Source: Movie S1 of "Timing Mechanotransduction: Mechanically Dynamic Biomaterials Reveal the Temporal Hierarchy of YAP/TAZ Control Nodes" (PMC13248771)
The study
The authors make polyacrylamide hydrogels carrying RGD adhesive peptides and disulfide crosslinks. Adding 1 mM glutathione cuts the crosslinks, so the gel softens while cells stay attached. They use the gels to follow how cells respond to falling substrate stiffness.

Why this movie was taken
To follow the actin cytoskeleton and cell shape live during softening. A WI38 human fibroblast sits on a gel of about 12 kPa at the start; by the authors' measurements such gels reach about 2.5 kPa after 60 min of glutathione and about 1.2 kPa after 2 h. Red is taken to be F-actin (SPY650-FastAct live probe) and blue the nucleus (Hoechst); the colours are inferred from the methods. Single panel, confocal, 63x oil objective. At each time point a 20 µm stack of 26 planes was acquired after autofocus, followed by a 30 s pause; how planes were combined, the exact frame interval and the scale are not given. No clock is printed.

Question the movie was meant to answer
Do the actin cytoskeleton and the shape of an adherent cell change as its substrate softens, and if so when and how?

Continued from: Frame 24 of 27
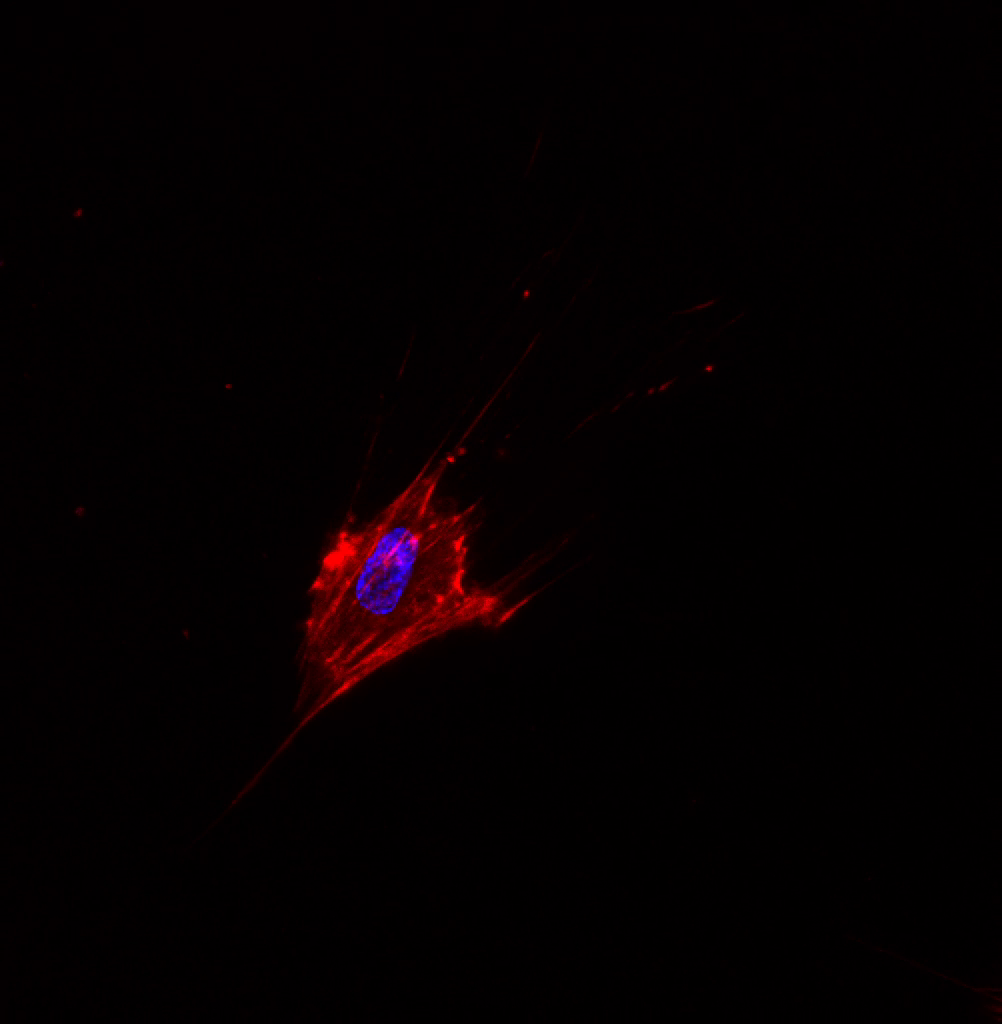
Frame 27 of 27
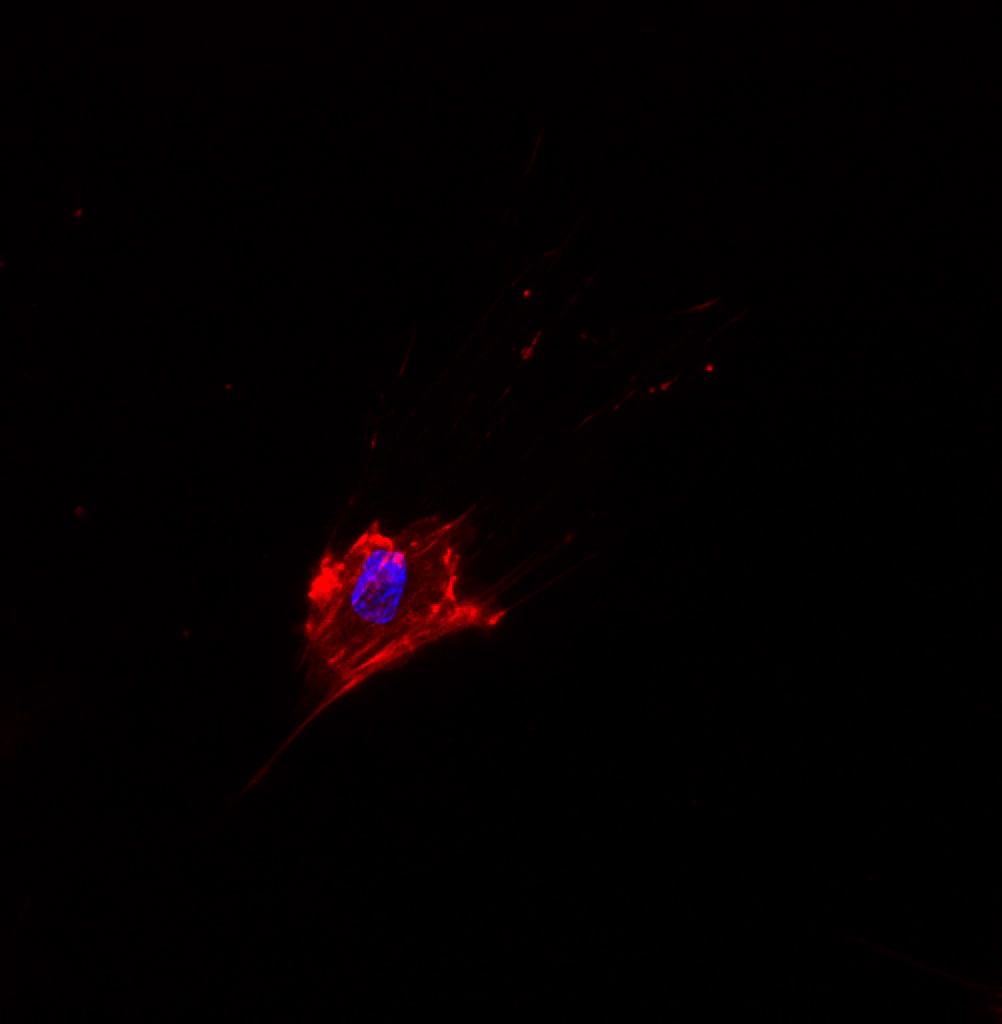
The fibroblast loses its inner spike, the last long anchor on its retracting side. The spike's base first slides in slightly, then recoils to the nucleus within one interval, and F-actin condenses into a bright arc there. An outer length of the old strand stays behind, and in the last frame a bright bead sits near its outer tip in place of most of that length. The strand probably broke between its ends and its outer part recoiled toward contacts that still held, though a settling particle seen in one frame could look similar. Abrupt failure has therefore returned after the slow slippage, which weakens my suggestion that lower prestress explained the gentler retraction. The bleb-like bulges persist along the released margin.

The nucleus shortens at nearly constant width, so it rounds, and shifts toward the trailing end as the long bundles crossing it give way to shorter actin remnants. Loss of axial pull may be the cause, but so may the smaller footprint itself: in other work nuclear shape follows how far the cell is spread, and removing cytoskeletal stress alone does not round an elongated nucleus (PMC10308086). The slight indentation beside the arc suggests local pressing. Bundles along the opposite flank persist, while the trailing process shortens and curves, perhaps slackening. The cell ends compact, with under a third of its starting footprint, but still attached and partly bundled: its response has been staggered regional detachment rather than uniform fibre dissolution, though without an untreated control, softening remains the probable rather than proven cause.

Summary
A spread fibroblast holds its shape by balancing myosin pull on actin bundles against adhesions to the gel. As glutathione softens the gel, this cell loses that balance one region at a time and ends with under a third of its starting footprint. Frame intervals are unknown, so I give times as frames. At frame 1, parallel stress fibres span a broad, many-cornered cell. The broad end creeps inward from the first intervals (about 10% of the footprint by frame 5), and at frame 6 it caves in to about a nuclear width from the nucleus, packing F-actin at the notch. A neighbouring lobe recoils by frame 8. The outline holds around frame 12 with its bundles kept between surviving anchors. Slow slippage follows in frames 16–20, the outer corner is lost by frame 24, when bleb-like bulges appear on the released margin, and the inner spike is lost by frame 27. Bundles thin out on the released side but persist along the opposite flank. The nucleus shifts toward the trailing end, shrinks in outline and rounds. Contraction outlasting local anchorage probably drives this, with bundles disassembling or bunching after release.

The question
The movie answers this partly. It shows clearly that both actin and shape change: the cell goes from broad and well bundled (frame 1) to compact and partly bundled (frame 27). It also shows how, through abrupt recoils (frames 6, 8 and 27's spike, which goes at frame 26) separated by a hold (frame 12) and slow slippage (frames 16–24). Retraction begins within the first five frames. Bundles blur then too, but their definition partly recovers by frame 8 and focus contributes; lasting loss of long bundles comes late, after local release, so shape loss leads lasting fibre loss here. It cannot place these events in minutes or against stiffness, because no clock or frame interval is given. With one cell and no untreated control here or in the paper's other two movies, it cannot prove softening is the cause; spontaneous retraction or direct effects of glutathione or imaging remain possible.

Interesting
First, the fibroblast leaves F-actin streaks and beads on the gel. Several from frames 6–12 are still there at frame 27, having crept outward, away from the cell, by less than a tenth of the nucleus's starting length while specks on the gel elsewhere move less. Some contacts may thus outlast their link to the cell body, so failure may lie in the cell rather than at the ligand; the outward creep could be gel springing back as the pull ends, or the remnants contracting. I am moderately sure of the first part only; labelling integrin, paxillin and membrane, with beads in the gel, would test it.

Second, the nucleus halves its projected area between frames 1 and 27. Nearly a fifth goes in one step with the collapse at frame 6, it then holds through the pause, and the rest goes steadily from about frame 16. In another cell from the paper's movies the nuclear outline also more than halves and rounds as one end retracts. It may become taller as the footprint shrinks, or lose volume or tilt. From frame 18 total Hoechst signal falls as well, so some of it may leave the imaged depth or bleach. The smaller outline is clear, the cause uncertain; measuring height and volume from the stacks, with YAP imaging, would help.

Third, retraction is strongly one-sided: the trailing end and its flank hold while the opposite end fails repeatedly. Pre-existing polarity or stronger adhesions could explain this, or uneven softening. I am sure of the asymmetry but not its origin; traction mapping, local stiffness measurements and myosin inhibition across many cells would separate these.

